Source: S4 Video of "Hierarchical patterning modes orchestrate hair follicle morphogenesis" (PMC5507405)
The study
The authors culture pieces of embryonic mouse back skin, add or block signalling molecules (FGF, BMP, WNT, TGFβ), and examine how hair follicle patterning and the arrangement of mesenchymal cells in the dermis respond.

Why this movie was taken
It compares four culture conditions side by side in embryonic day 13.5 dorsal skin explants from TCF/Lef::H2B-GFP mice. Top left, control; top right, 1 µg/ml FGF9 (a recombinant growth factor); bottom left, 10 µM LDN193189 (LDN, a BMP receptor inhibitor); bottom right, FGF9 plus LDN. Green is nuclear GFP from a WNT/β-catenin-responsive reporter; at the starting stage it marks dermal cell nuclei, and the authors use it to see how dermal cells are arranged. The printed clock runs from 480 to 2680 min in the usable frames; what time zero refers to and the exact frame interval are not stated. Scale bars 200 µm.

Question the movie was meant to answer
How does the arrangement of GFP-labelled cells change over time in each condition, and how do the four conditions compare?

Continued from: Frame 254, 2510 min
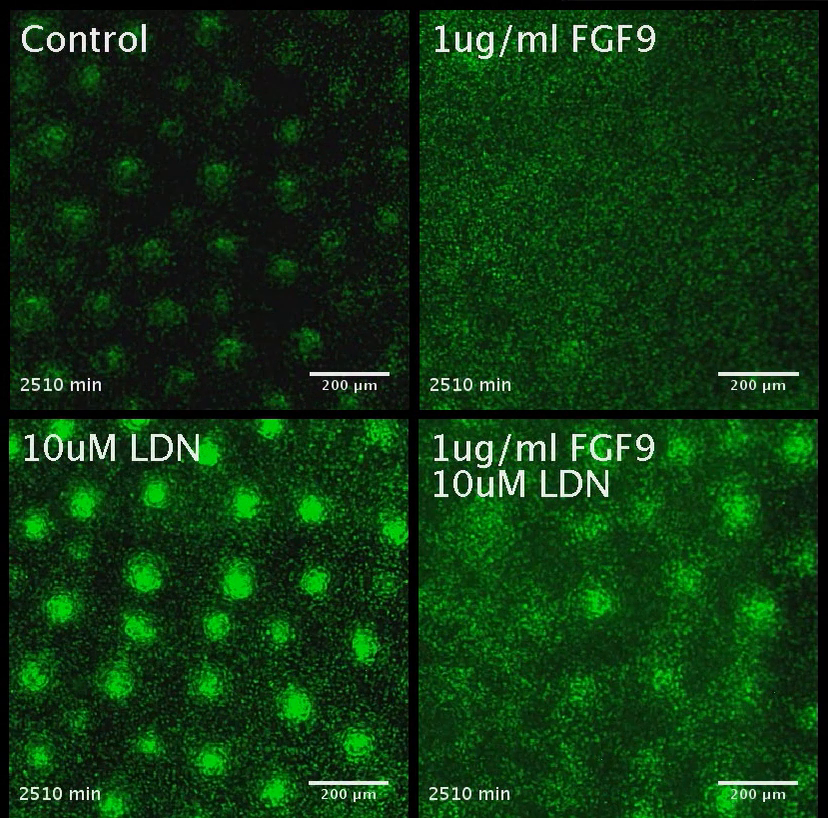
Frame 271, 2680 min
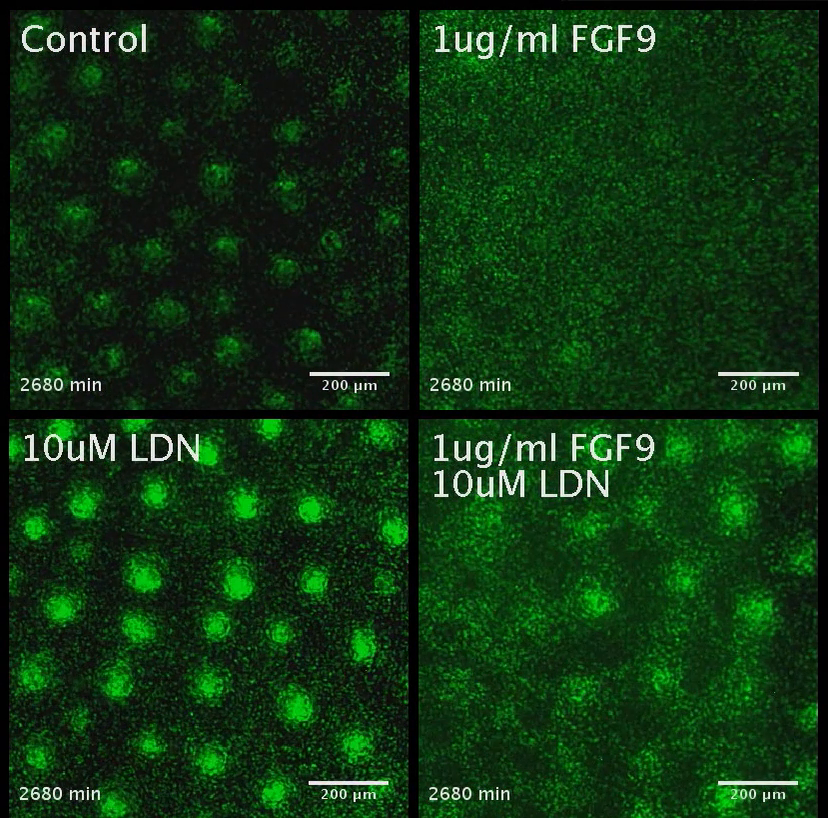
The condensates have settled into a stable state: over these last three hours no explant gains or loses a clear site. LDN cores hold their positions and spacing while brightness only fluctuates, so cohesion probably now maintains the clusters more than recruitment enlarges them. One small control cluster becomes a clearer ring of nuclei around a dim centre, perhaps epithelial cells of a bud encircled by dermis, or a tissue level with fewer labelled nuclei.

With FGF9 plus LDN, the aggregates persist but stay less contrasted than in LDN. The two sites in the former carpet keep sharpening slightly, while the drawn-out site nearer the edge stays loose, so compaction is still uneven between sites. FGF9 alone keeps its weak edge patch within an otherwise near-uniform carpet.

Together, excess FGF blocks an array only while BMP receptors can signal. BMP could do this by suppressing attraction between dermal cells rather than actively dispersing them, as I implied. A mesenchymal attractant such as TGFβ remains plausible but untested here, as does unseen placode guidance.

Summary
Embryonic dermal fibroblasts begin as a near-continuous layer and gather into condensates that partner with epithelial placodes. Known work credits placode FGFs with attracting them (PMC6107334) and BMP with restraining placodes. From 0 to 500 min no explant forms an array, but LDN has a diffuse central patch by about 420 min and a neighbour about 220 µm away by 480 min. These sharpen in place and others join, giving a clear LDN array by 840 min. Control patches become recognisable between about 500 and 650 min, strengthen more slowly, and reach a similar stage near 1150 min. Both arrays then consolidate at nearly fixed sites while the dermis between them darkens. Added FGF9 keeps cells almost uniformly spread to 2680 min, apart from a weak edge patch seen from about 900-1100 min. FGF9 plus LDN forms broad crowding from about 650-730 min, distinct aggregates by 1830 min and a looser, incomplete array by 2680 min. Excess FGF probably masks local guidance, while BMP receptor signalling limits the cells' own clustering. Migration is the likeliest mechanism, but individual paths were not followed. Even the unpatterned FGF9 carpet dims by about a third after its early peak, so some darkening between clusters may be general GFP loss rather than departing cells, and reporter changes could contribute to bright cores.

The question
The movie answers this clearly for arrangement and only partly for mechanism. All four explants start unpatterned (0 and 340 min). Control cells form spaced clusters, faint at 1150 min and well defined by 1830 min. LDN cells form a brighter, higher-contrast array sooner (1150 min), but without more clusters than the control eventually makes: nearest neighbours are about 155 µm apart in LDN and 145 µm in the established control. FGF9 cells stay dispersed, with only weak edge crowding at 2680 min. FGF9 plus LDN cells cluster late and unevenly (1830 and 2680 min); a second recording of that treatment also shows irregular, partly joined aggregates. BMP receptor blockade thus partly overcomes the FGF9 block. With one explant per condition here, LDN's lead could reflect age or region. Neither placodes nor TGFβ activity is visible, so the clustering signal remains unidentified.

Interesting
1. With FGF9 plus LDN, several main neighbouring clusters lie about 205-230 µm apart despite FGF supplied everywhere. Dermal cells may self-organise by attracting neighbours and depleting their surroundings; coalescence without epithelial signals is known under some conditions (PMC10553821). I am moderately confident in the spacing, less in the mechanism. Test with epithelium-free dermis, placode markers and TGFβ receptor inhibition.

2. One elongated LDN aggregate shortens steadily from about 165 µm at 1150 min to 80 µm by the end, passing through a two-lobed stage near 1830 min. Close condensates may merge by cohesion, correcting spacing errors. The shape change is clear, but tissue tilt or selective cell loss could contribute. Test by differently labelling the two lobes with a photoconvertible protein and by blocking adhesion or contractility.

3. Many late LDN and control clusters gain ringed fringes, and one control cluster becomes a ring with a dim centre. A closer control recording shows similar concentric nuclei, so the rings are unlikely to be only a focus or processing effect. Fibroblasts may wrap the condensate, or epithelial buds may be entering this plane; I am unsure which. Test with three-dimensional imaging of SOX2 (condensate), PDGFRA (fibroblasts) and E-cadherin (epithelium).

